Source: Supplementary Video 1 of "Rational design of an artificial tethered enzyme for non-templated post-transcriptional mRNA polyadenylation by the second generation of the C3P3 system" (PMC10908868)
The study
The authors engineer C3P3, an artificial plasmid-encoded expression system in which a phage RNA polymerase fused to a viral capping enzyme transcribes a chosen gene in mammalian cells. They test adding a poly(A) polymerase to it.

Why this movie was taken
To follow target mRNA made by the first-generation system (C3P3-G1) in living cells. CHO-K1 (hamster) cells were co-transfected by lipofection with the C3P3-G1 plasmid and a plasmid carrying a gene of interest (not named) under the C3P3 promoter. A SmartFlare probe was added to the medium: a gold nanoparticle whose Cy5 reporter strands are quenched until target mRNA binds and releases them. Single panel: brightfield in grey, probe fluorescence in red (channel labelled DsRed on screen). Images were taken every 5 min; the printed clock runs from 0 to about 20 h 50 min, although the text describes 48 h of recording. The time of clock zero relative to transfection is not stated. No scale bar is visible.

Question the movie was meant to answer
Does probe signal for the target mRNA change over time after transfection, and if so when and where in the cells?

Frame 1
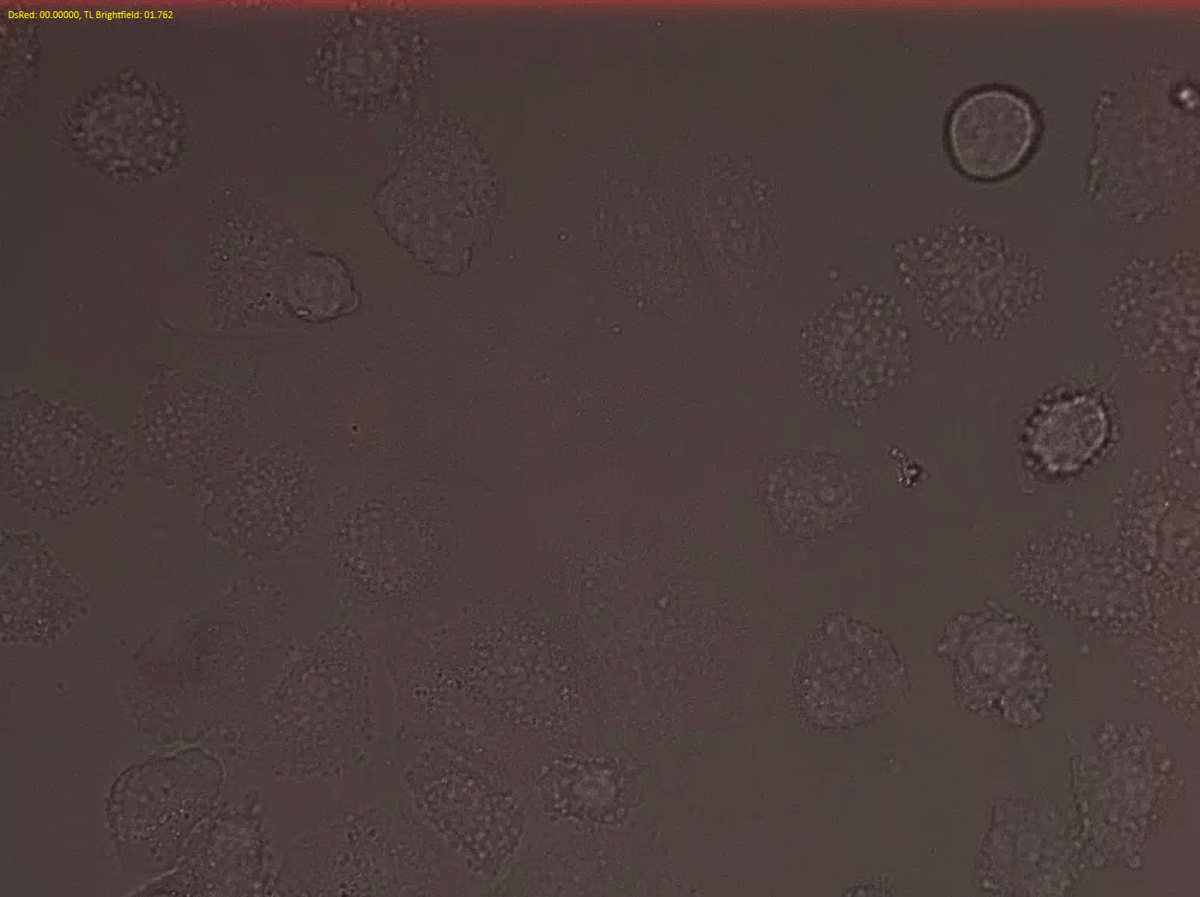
These CHO-K1 cells carry two plasmids that together form an artificial transcription chain. The host first has to express the C3P3-G1 enzyme from its plasmid. The enzyme's phage polymerase half then transcribes the gene of interest from the C3P3 promoter, while the fused viral enzyme caps the transcript. C3P3 was designed to work in the cytoplasm, so target mRNA should build up there without depending on host RNA polymerase II for that second step. The SmartFlare probe has to enter too, normally by endocytosis. Target mRNA then displaces its quenched Cy5 strand, so signal should report target abundance, although in other studies endosomal trapping and nuclease damage have also affected SmartFlare fluorescence.

At clock zero, no cell stands out with concentrated Cy5 signal. The faint, uneven haze runs across cells and the gaps between them, so it is best read as background. Either little target mRNA has been made, or too little probe has reached it; the frame cannot separate these. Most cells are attached and spread, with granular, probably vesicle-rich cytoplasm, and a few show a visible nucleus. Two are rounded and refractile, which could mean mitosis, loosening or stress after lipofection.

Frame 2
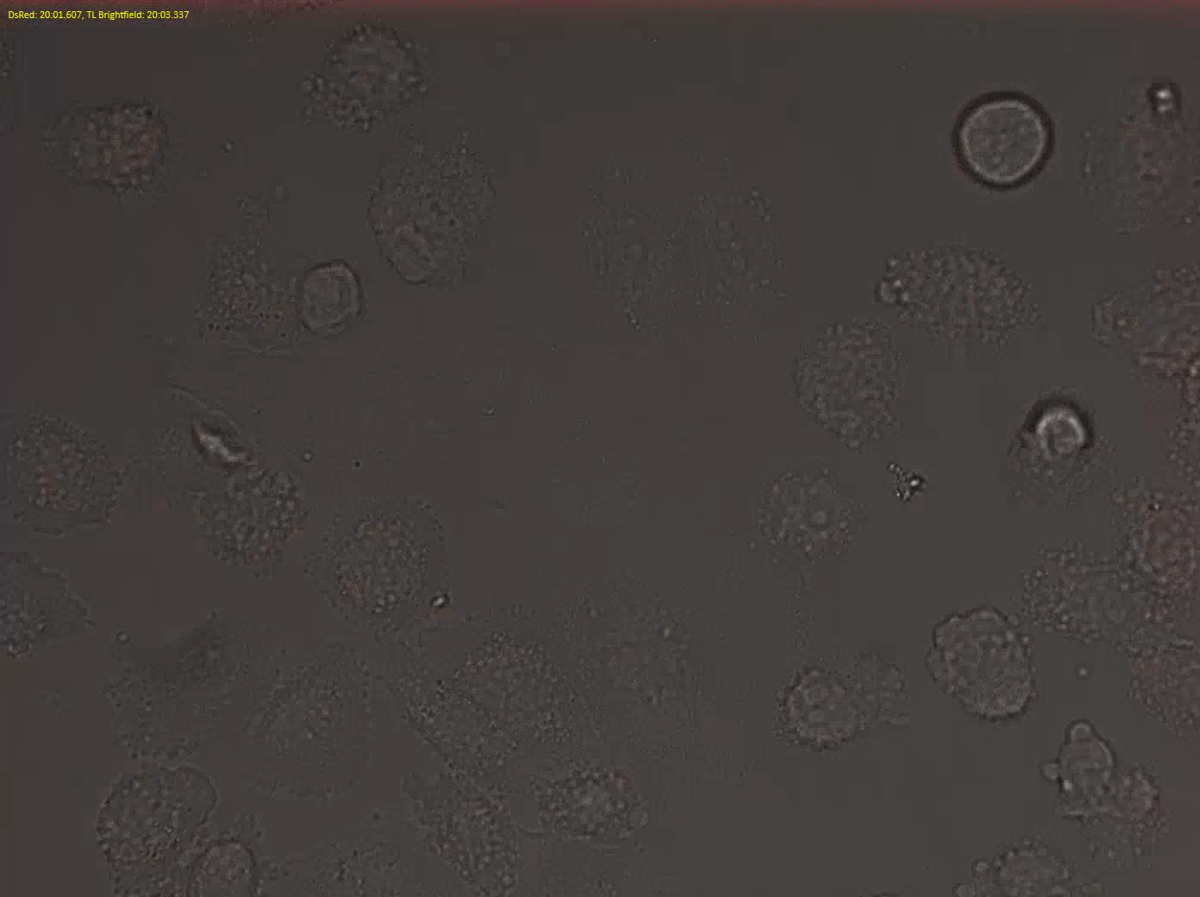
Within these first 20 minutes, a few cells begin to stand out with faint probe signal. It lies over the granular central cytoplasm, most clearly in a cell at the upper left and weakly in several others. Vesicles holding endocytosed probe could give this pattern, but the signal is too weak and coarse to place in single granules. Target binding or partial nuclease release could both unquench Cy5 there, so this is not firm evidence of new mRNA. The haze between cells has dropped, supporting its reading as background; that drop also improves contrast, so some signal may only have been unmasked.

Cell shape changes faster than signal. The rough-edged rounded cell now has a small refractile dome above a spread granular base, so it has not divided. At the lower right, one cell has contracted beside a granular remnant and another pushes out bleb-like lobes, which suggests cortical contraction, perhaps from lipofection stress. The smooth rounded cell stays round, with no sign of division.

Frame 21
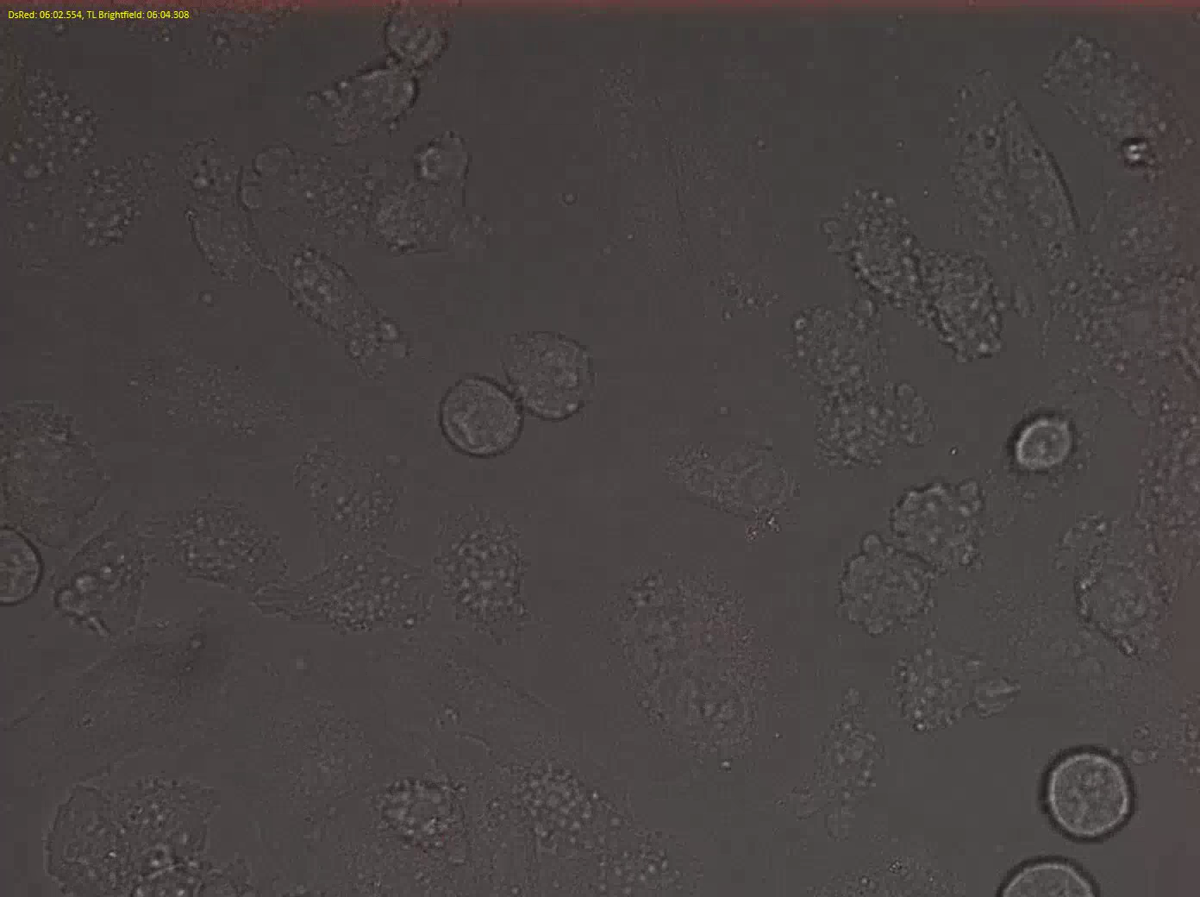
Over these nearly six hours, the cells divide more clearly than they build up target signal. The smooth rounded cell, undecided earlier, was in mitosis: it splits between 1 h 50 and 2 h 10, and by 3 h its probable daughters have flattened into an elongated pair. The granular cell below them rounds up by about 5 h 10 and is two cells by 5 h 30. At least six other rounded cells pair off, so much of the population is still cycling after lipofection. The small refractile cell takes another course: it contracts to a bright sphere and relaxes into a granular, partly spread cell several times, sometimes within 20 minutes, without dividing. Repeated cortical contraction in a living but stressed cell would explain this.

Probe signal does not rise with time; the faint signal at 20 minutes is nearly gone by about 1 h, so it was not a sustained start of target accumulation. Target mRNA or free, responsive probe may still be too scarce to detect. In other transfected cells, plasmid enters the nucleus as the envelope reforms at telophase (PMC8776997), so these divisions could favour later enzyme expression, but nothing here shows that yet.

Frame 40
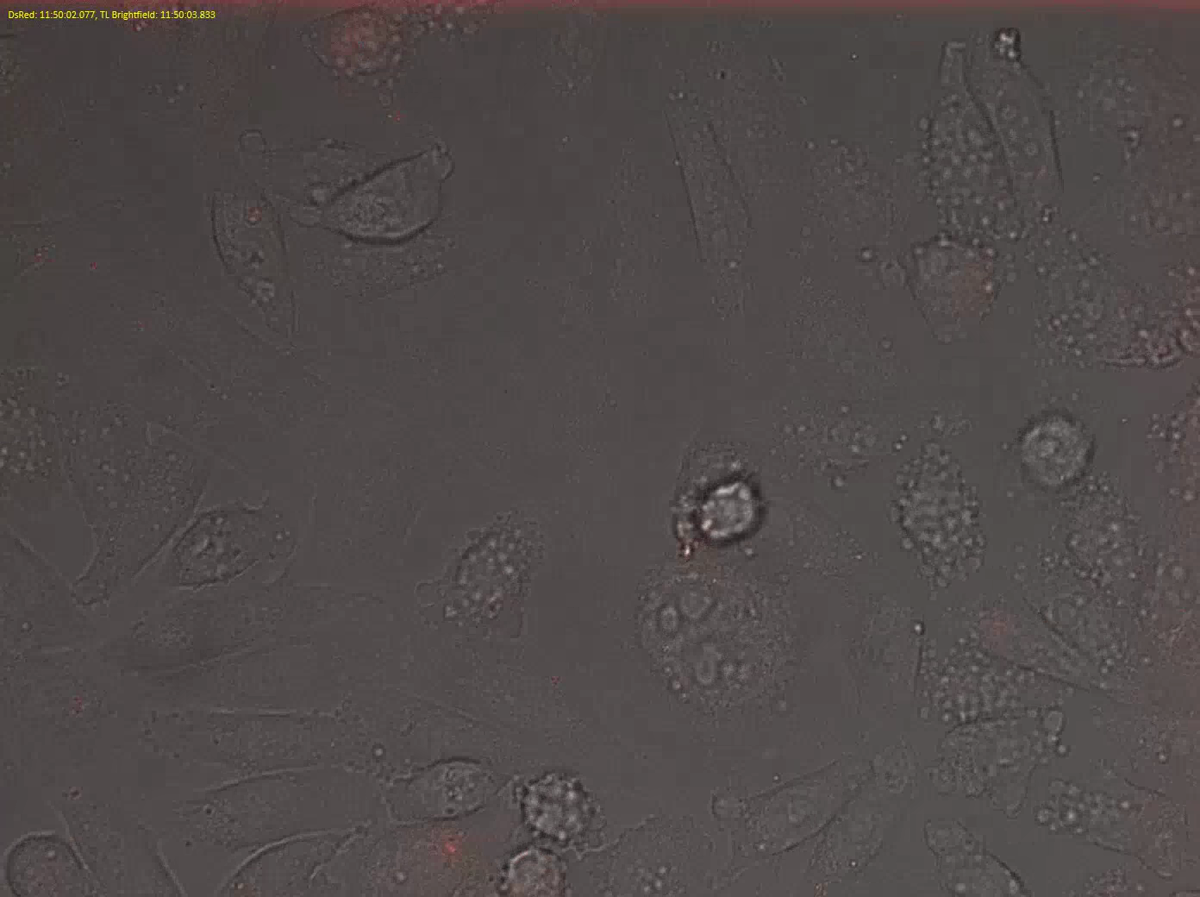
A minority of cells now hold probe signal for hours, the first sustained rise in the movie. One cell at the top gains a bright spot by 6 h 40, and diffuse signal builds over its granular cytoplasm from about 9 h. Another at the bottom shows spot and surrounding haze together from about 8 h 10; on the right, a spot at 9 h 20 to 10 h 20 gives way to haze. Probe may be leaving endosomes and meeting cytoplasmic target mRNA, although nuclease release or focus could look similar. Such patchiness fits a readout needing two plasmids plus probe in the same cell.

The central cell is less convincing: its signal sits on grains already at its edge at 6 h, which stretch into a strand as it rounds and may be surface-bound probe aggregates. It is smoothly round from 10 h 20 to 10 h 50, as in mitosis, then buckles into a kinked refractile body by 11 h 30. By 11 h 50 a pale granular cell lies against a refractile one, so a distorted division is as likely as death.

An unlabelled cell on the right divides between 10 h 20 and 10 h 30. The small contracting cell keeps cycling between round and partly spread.

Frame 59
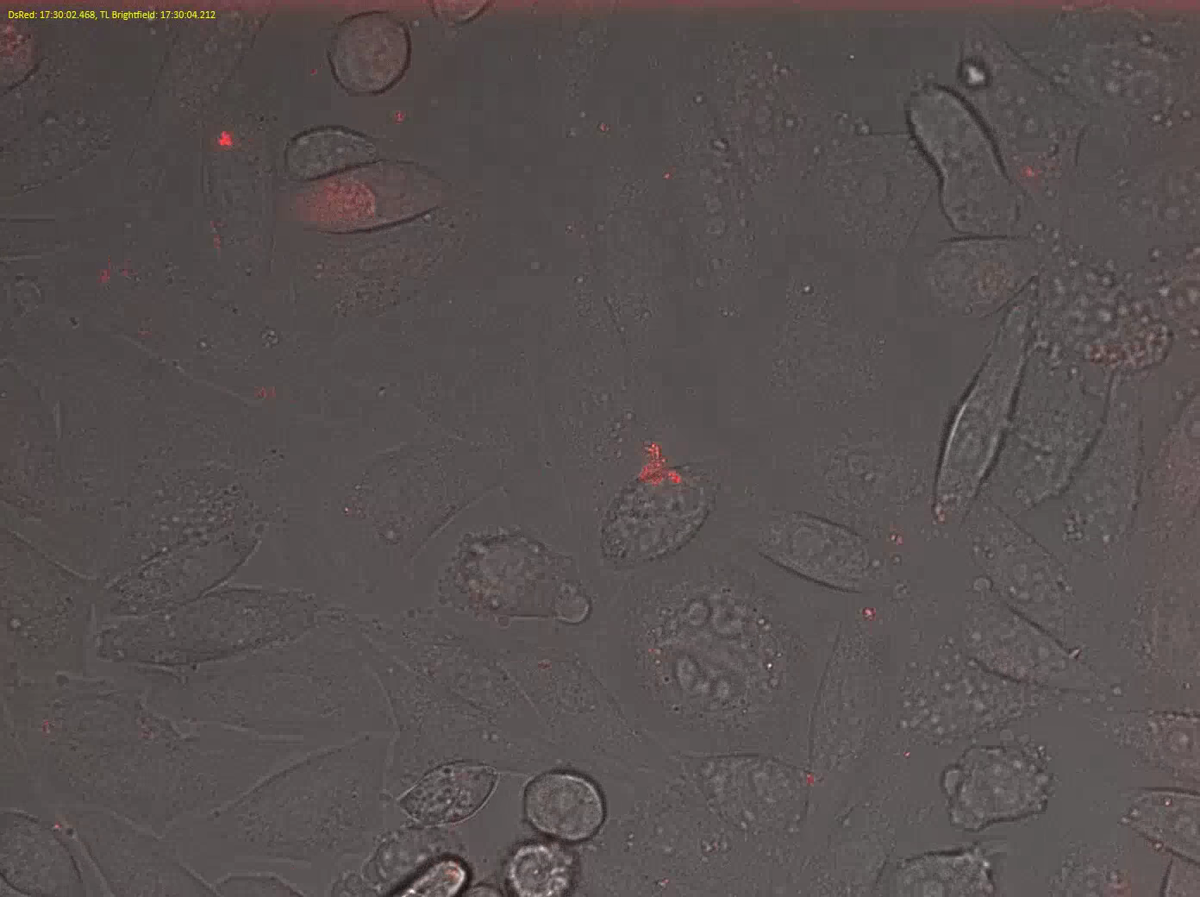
One cell now gives the clearest case so far of target mRNA building up. A spindle-shaped cell at the upper left gains faint grains by about 12 h 20 and rises roughly sevenfold above its surroundings by 17 h 10, with dense granular signal over its middle and weaker haze along its cytoplasm. The grains probably mark probe in perinuclear endosomes, and the haze either escaped probe meeting transcript or strands freed by nucleases. Its touching neighbour stays nearly dark, so the rise is not general, though unequal probe uptake could also explain that. The labelled top cell rounds by about 14 h and holds a weaker, steady haze. The bottom cell's haze ends when a labelled cell there pulls in at 15 h 40; by 17 h 30 it is a narrow refractile body, probably dying.

Scattered puncta multiply, and the central grains brighten as a cluster protruding from the cell edge. That fits aggregated probe on the surface, where unquenching need not report mRNA.

The central refractile cell respreads by 13 h 30, so it was alive; whether the pale cell beside it was a daughter is unclear. The small contracting cell on the right flattens without dividing, and a granular neighbour lengthens and slides alongside it.

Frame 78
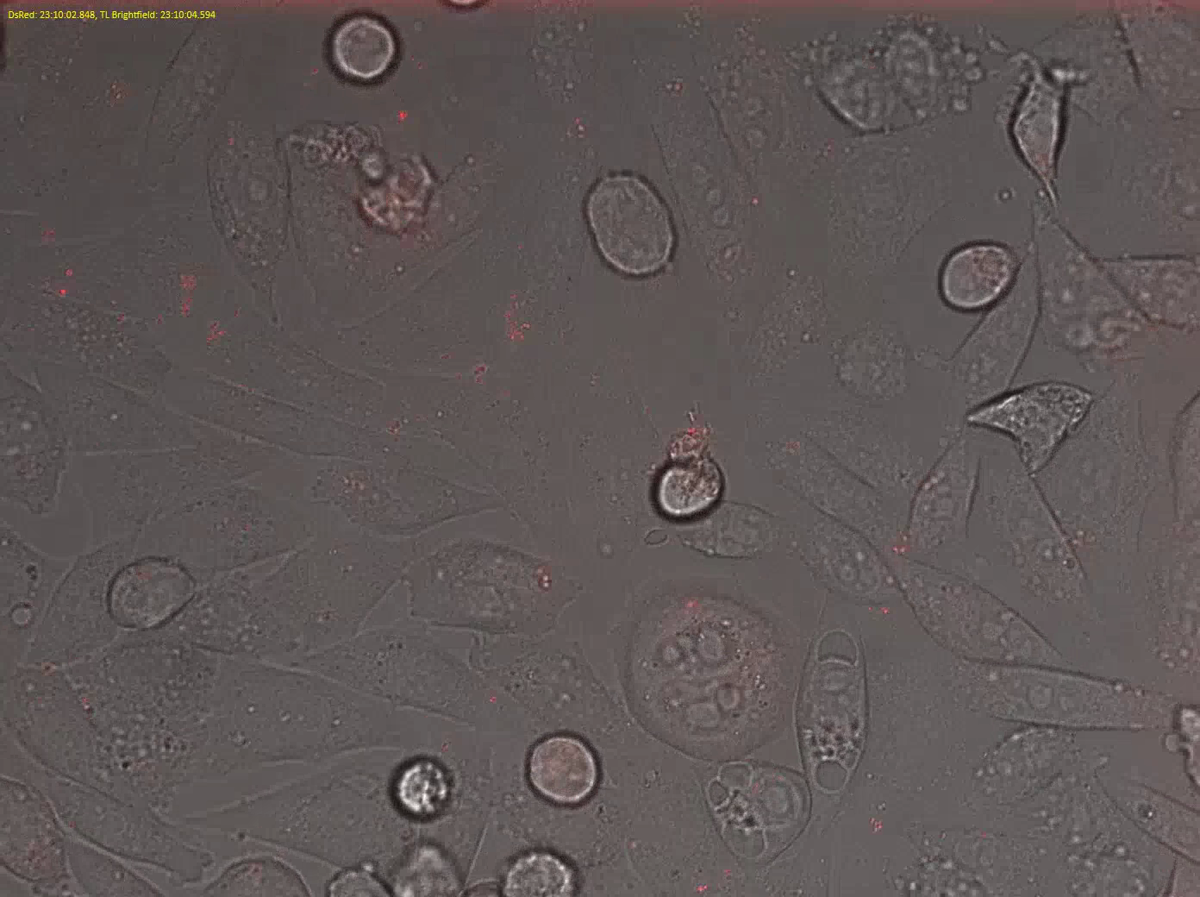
The cell that looked like the best case of target mRNA build-up dies. Its signal rises while it is still spread, until about 19 h, so rounding did not create the rise. It rounds by about 19 h 20, turns refractile with a vesicle inside and stays brightly labelled until 22 h 50; by 23 h 10 it is a shrunken, fragmented mass without its diffuse haze. Its membrane probably ruptured and let soluble Cy5 strands escape. Stress, leaky endosomes and nuclease release could have raised its signal, although heavy expression could itself have been toxic. Its neighbour also shrivels into granular debris.

A smooth cell beside the giant, round since about 14 h 30, brightens several-fold from 17 h 50, while the round top cell loses about half its haze after 19 h 30. The giant cell with several nuclei gains faint haze and puncta. It was already multinucleate at about 7 h and was not seen to round before then, so the failed division or fusion that made it probably preceded the movie.

Puncta grow more widespread, consistent with continuing uptake. Several unlabelled cells divide, and two near the giant fill with vacuoles, probably from stress. The central cell blebs around 22 h 50 and contracts to a small refractile body with its grains outside, supporting surface aggregates.

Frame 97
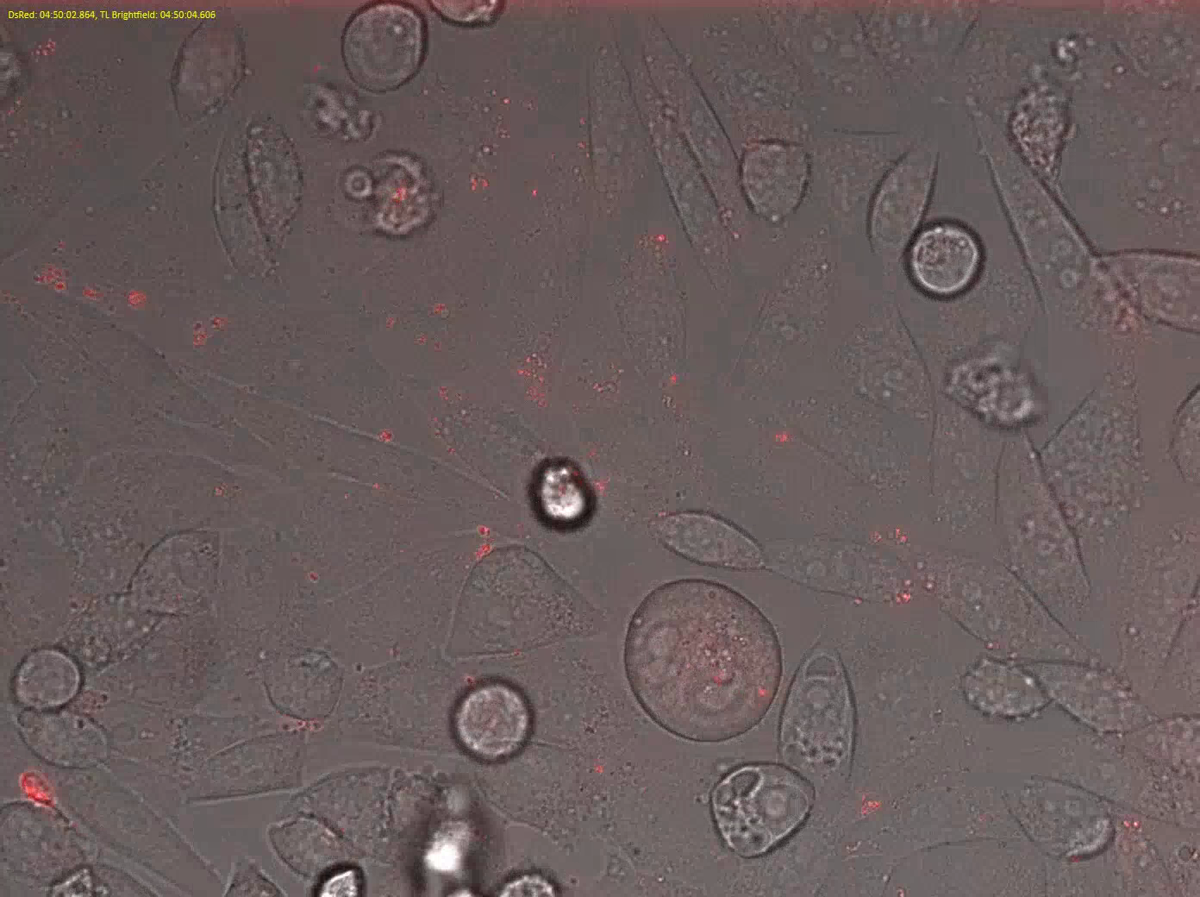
Cell division and target signal remain uncoupled. With the printed clock past midnight, this is about 28 h 50 min, in keeping with the longer recording described. Around 25 h 30 several unlabelled cells round up together, and most are respreading pairs by 27 h. If mitosis helped plasmids reach the nucleus, these cells show no probe response yet.

The multinucleate giant becomes the best living candidate for target mRNA. Its haze rises roughly fivefold by about 27 h 40 as it withdraws its thin skirt and rounds, while grains brighten on one side and then lie between its nuclei. Its footprint shrinks only about a fifth, so thicker cytoplasm alone is unlikely to explain the rise; uptake or nuclease release still could. The hazy round cell nearby deforms and rounds again without dividing, and its haze falls by half or more although it stays intact, so signal can also decline before death. The round top cell relaxes from about 24 h 20 undivided, probably after a failed mitosis, with little haze left.

Puncta multiply, though background also steps up in this frame. The upper-left corpse still holds grains, so puncta need no living cell. One cell's internal-looking spot ends up outside its edge, and the brightest cluster arrives from outside the field; both look like aggregates. The central cell is now a drifting, refractile body, probably dead.

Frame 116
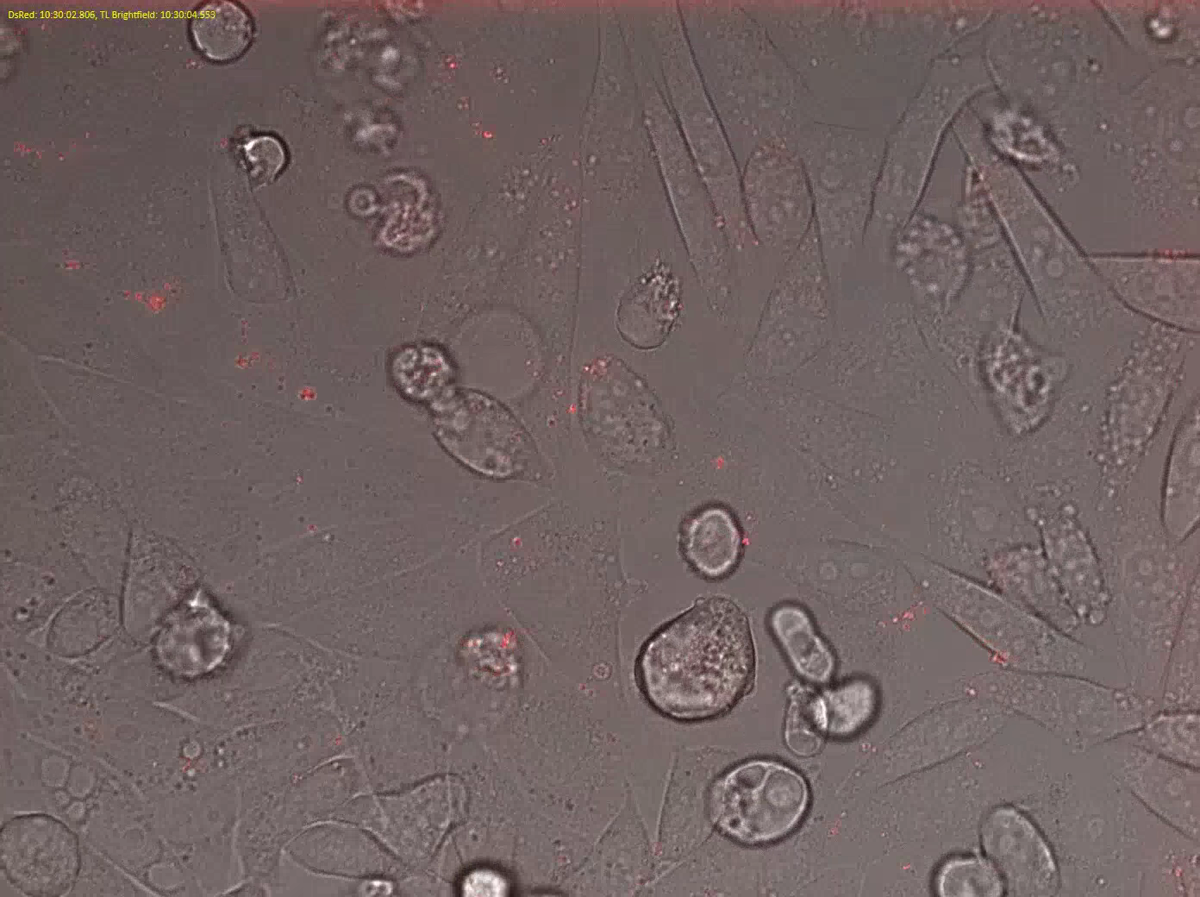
Cell death now removes the best signal-bearing cells, so target mRNA does not visibly keep accumulating. The multinucleate giant keeps its nuclei and haze near its peak until about 31 h 50, then within an hour contracts, blebs and turns refractile. By 33 h 40 it is a shrunken, granular body with about a third of that signal, probably as failing membranes let soluble Cy5 strands leak. The nearby hazy round cell differs: its haze has almost gone by 30 h 40, while it is still round and intact, and only at 31 h 30 does it become a condensed granular mass in a pale, swollen ghost. Much of the bright signal then seen on it is an outside aggregate that meets the corpse, not probe it retained. Death may follow lipofection, heavy expression or age-related stress; the movie cannot tell which.

One vacuolated neighbour rounds by 32 h 10 and by 33 h 40 has split into several lobes, which could be apoptosis or an abnormal division. The central dead cell gains a pale balloon. The round top cell, once hazy, shows rounded inclusions or nuclei at 31 h 20 and has disintegrated by 32 h 10. Yet two right-hand cells come from a division at about 30 h 30. Remaining puncta look sparser, partly because the brightest cluster has left the field.

